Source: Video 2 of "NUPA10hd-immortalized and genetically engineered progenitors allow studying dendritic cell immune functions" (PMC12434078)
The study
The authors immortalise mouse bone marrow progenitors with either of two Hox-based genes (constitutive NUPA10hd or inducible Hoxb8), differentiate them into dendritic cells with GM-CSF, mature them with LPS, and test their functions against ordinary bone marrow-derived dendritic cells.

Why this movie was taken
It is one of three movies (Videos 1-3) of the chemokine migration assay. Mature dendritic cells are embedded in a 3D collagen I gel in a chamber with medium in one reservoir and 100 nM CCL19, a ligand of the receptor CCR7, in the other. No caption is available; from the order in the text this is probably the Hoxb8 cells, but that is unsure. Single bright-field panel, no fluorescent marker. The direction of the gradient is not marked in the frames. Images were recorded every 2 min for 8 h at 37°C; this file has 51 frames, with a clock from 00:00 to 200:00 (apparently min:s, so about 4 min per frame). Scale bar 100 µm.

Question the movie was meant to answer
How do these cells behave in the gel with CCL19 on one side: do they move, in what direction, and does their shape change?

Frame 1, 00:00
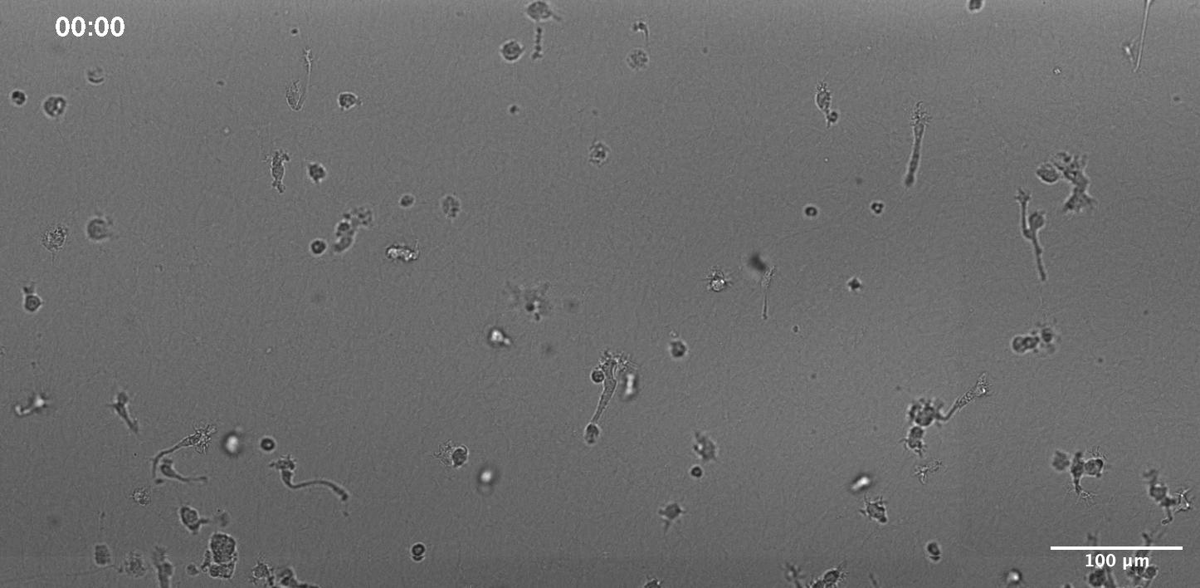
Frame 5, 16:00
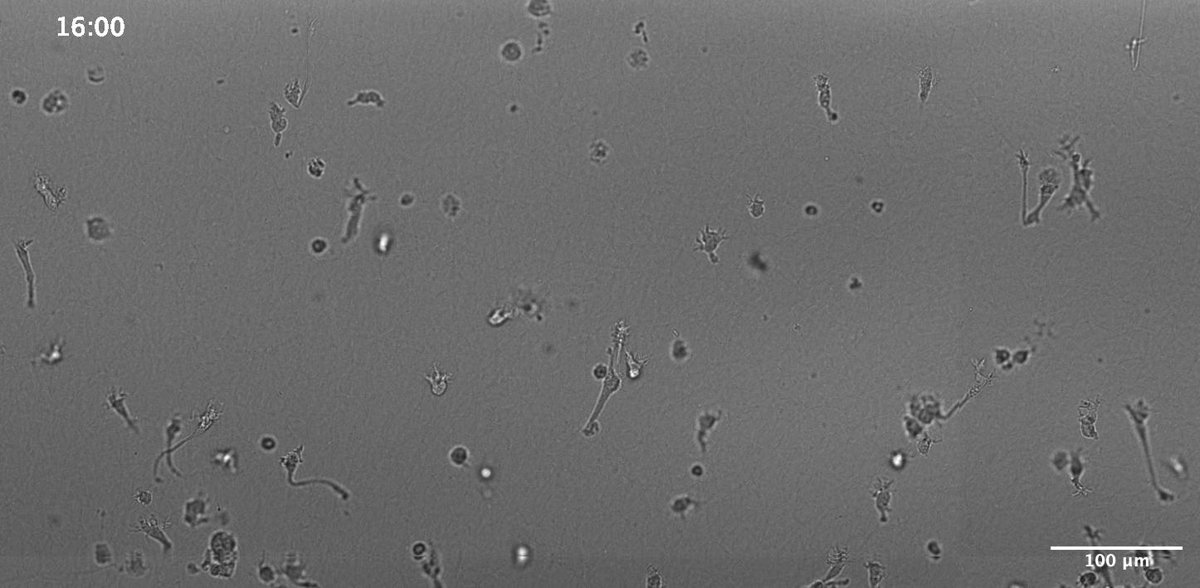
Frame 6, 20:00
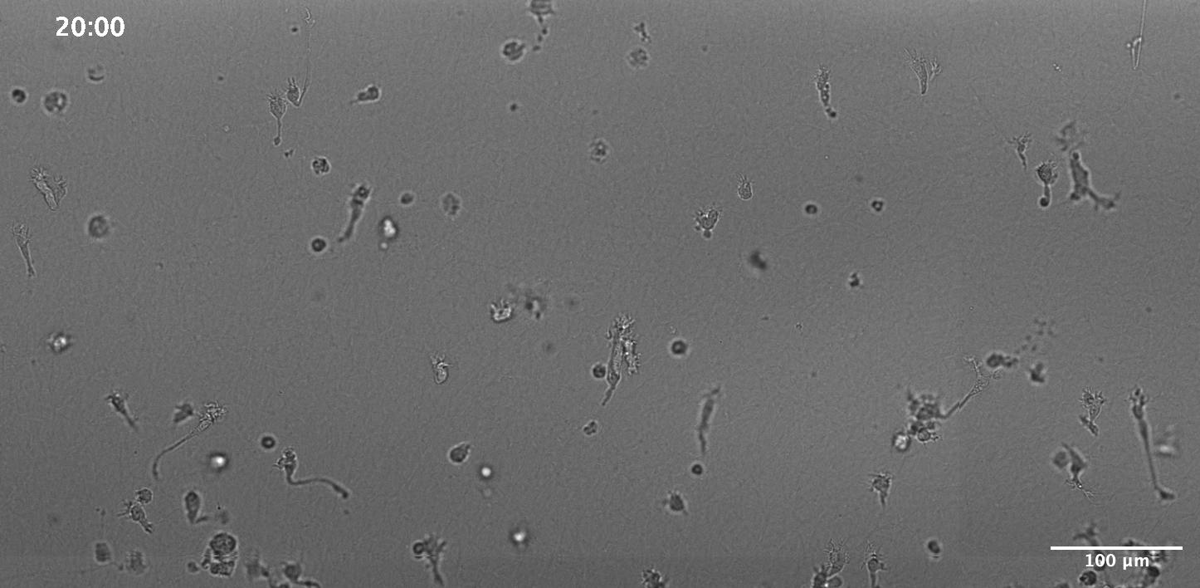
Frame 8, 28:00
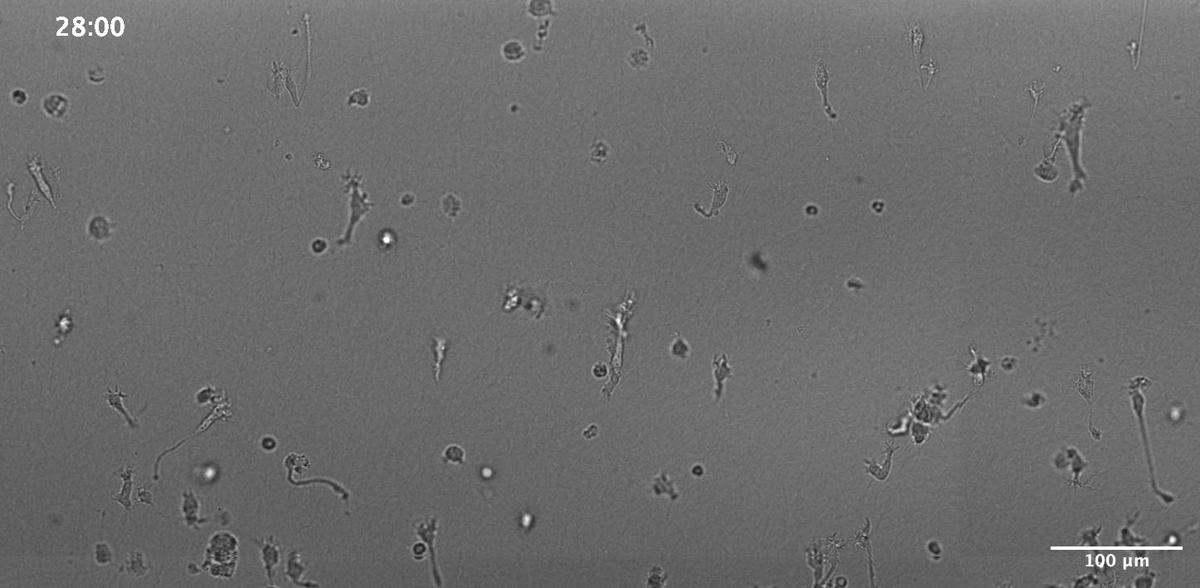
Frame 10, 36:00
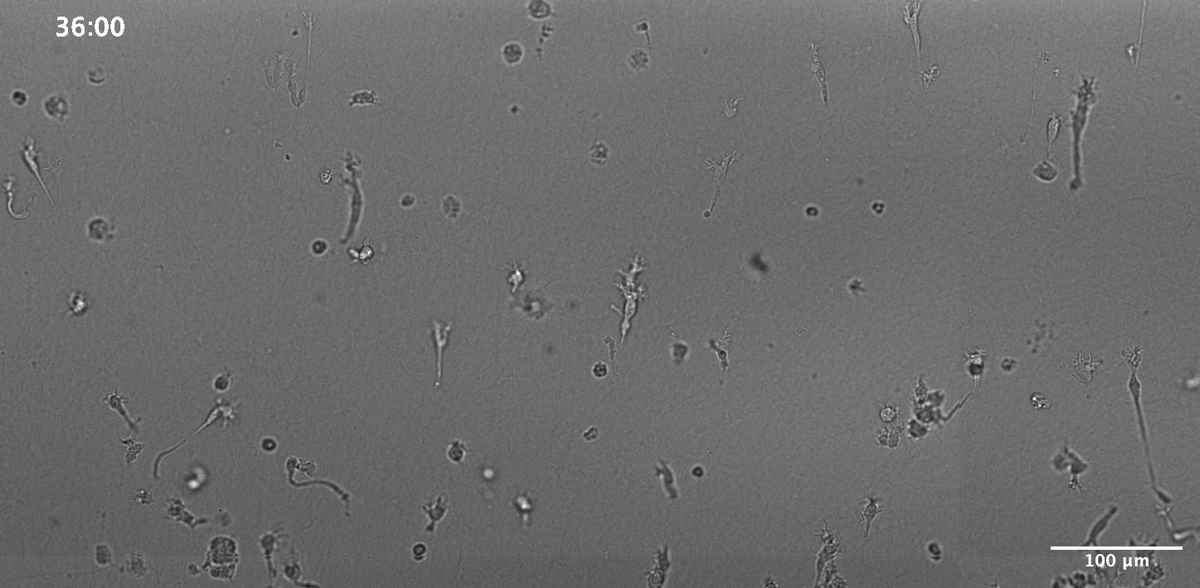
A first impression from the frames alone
Stretched cells seem to anchor their rears repeatedly at or beside stationary round cells. Seen: several long cells have a fixed tail that ends on or next to a non-moving round body. Examples are the thick upper-left cell early in the movie, the central cell at 00:00-20:00, a process beside a central round cell near 120:00-128:00, a spindle above a round cell at upper right near 164:00-176:00, and the long-tailed cell right of the clump. The notes treat these one by one, not as a rule. Inference: round cells may be sticky sites (dying cells, immature adhesive cells, or cells fixed to collagen), so the stretch-and-release cycle may come from cell-cell snagging as much as from the cells' own rear adhesion. Established knowledge: interstitial dendritic cell migration needs little integrin adhesion, which makes strong rear anchors notable. Alternatives are chance overlap in projection, or round bodies that are shed uropods.

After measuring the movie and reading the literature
Stretched dendritic cells seldom anchor on round cells
Some crawling immune cells have their tails held at or beside motionless round cells, but in this movie 18 of 22 detected held-tail sites lie more than 15 µm from any such cell, and held tails are not significantly closer to them than tails that are not held.

Not testable here: whether tail and round cell touch in depth, whether the round cells are dead, and what holds the tail. Those need z-stacks, a viability dye and adhesion blocking.

Dendritic cells crawling through collagen up a CCL19 gradient sometimes leave their rear behind, so the body stretches and later releases. The first reader proposed that these tails are caught at stationary round cells. The legend identifies the movie as Hoxb8-derived cells.

The single sightings are mixed. Two of five touch or hook round a round body in projection: a central tail in frames 1-5 and a V-shaped cell in frames 29-35. Three of five are beside one: the thick upper-left cell has a visible gap, the upper-right tail ends on its own small bead, which stays behind, and the long-tailed cell is held beside a blurred body.

As a rule the idea fails. Of 22 detected sites where a tail stays fixed, 18 lie more than 15 µm from any stationary body. The 4 close ones compare with 1.5 for shifted positions (p=0.06) and with 32 of 230 for rears that are not held (p=0.39). Median distance is 45 µm, against 47 by chance. The other movies give 2 of 11 (bone marrow-derived cells) and 3 of 44 (NUPA10hd), neither significant.

Some measurements go the other way. A first count gave 7 of 29 (p=0.004), but fused tails with bodies. Summed over the three movies, 9 of 77 sites are close where shifts predict 3.4 (about p=0.01, my arithmetic). Unheld rears predict about 6.1, which is not significantly fewer, so crowding of cells and bodies in the same places may explain much of it. Motile cells also slow near round bodies here (0.92 against 2.03 µm/min). Wobbling bodies contribute to that, yet my filter against wobble removed every body near an anchor, so it cannot settle the point. One bone marrow cell stays held to a dark knob in every displayed frame from 1 to 51; the knob may be its own tail end. Power is only 0.54 if 30% of anchors were at round cells.

The best reading is incomplete rear retraction in the gel, with a few genuine or projected contacts. Failed rear contraction is established for dendritic cells in collagen after galectin-9 loss (PMC12456409) and for neutrophils; applying it here is inference. The source passages, Figures 2 and 7 and the supplement text do not report tail anchors. What is left as new is only an unproven minority of snags.

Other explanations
(a) A minority of real tethers to round or dying cells, about 25%. FOR: centre frames 1-5, V-shaped cell frames 29-35, long tail at the blurred body; the pooled excess over shifts; motile tracks slow near bodies in Video 2 (0.92 versus 2.03 µm/min; 1.00 versus 2.13, per-body median p=0.024) and per-body median in Video 1 (p=0.035). AGAINST: no significant excess over unheld rears; some slow steps come from wobbling bodies, e.g. (50,106) at -0.02 µm/min. With low-wobble bodies only, 1.56 versus 2.21, p=0.21, 8 bodies. That filter also drops every body near an anchor (0 of 22 left), and contact could itself cause wobble, so it does not refute slowing.
(b) Beads and knobs are the cell's own tail tip or left-behind material: supported in one case, (794,221), frames 46-48; others leave with the cell. It does not explain the larger pre-existing bodies. In Video 1 one cell is held to a dark knob in all displayed frames 1-51: (a) or (b), undecided.
(c) Round cells as the general cause of stretch-and-release: below 5%, since 18 of 22 sites have none within 15 µm.
(d) Projection at different depths: plausible for the blurred body at (1064,461), untested.

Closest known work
Nearest opened: PMC12456409 (keyword passages). Galectin-9-depleted human DCs in 3D collagen fail to contract the rear and uropods persist. Same: DC in collagen, held rear. Differs: knockdown, human cells, no round-cell anchors. Left as new: only the unproven possibility that a minority of tails is held by round neighbours.
PMC3808352 (opened, keyword passages): FLNa-null neutrophils elongate with poor tail retraction. Differs: neutrophils, no collagen gel in the passages read.
PMC5399032 (opened, keyword passages): activated beta2 integrins raise adhesion and lower migration of mature DCs. Differs: virus-infected, plate and transwell assays.
PMC9234131 (opened, keyword passages): MoDC in the same chamber type; nothing on tails or round cells in these passages.
PMC7265309 (abstract opening only): DCs retract protrusions to avoid entanglement, via microtubules, Lfc and RhoA.
Searches on tethering to dead or bystander cells returned no title or abstract opening describing it for DC tails; this is a limited search.

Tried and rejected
Anchor count without static-signal removal: Video 2 7 of 29 (shift p=0.004), Video 1 4 of 14 (p=0.009), Video 3 3 of 50 (p=0.17); Video 1 median also closer, p=0.007. Set aside because tails fused with round bodies are assigned to them. Slowing of all tracked objects near bodies, all three movies: set aside because wobbling round bodies count as slow movers. Slowing of net-motile tracks: present in Video 2, weaker in Videos 1 and 3, not resolved. Low-wobble filter: leaves 8, 5 and 1 bodies at its loosest limit and none near an anchor, and crashed at its last Video 3 setting; printed p=0.0 values beside empty (nan) results are meaningless and not used. The anchor detector takes the lowest point of elongated objects: it can cut thin tails short (627,217) or mark the round body (596,383).

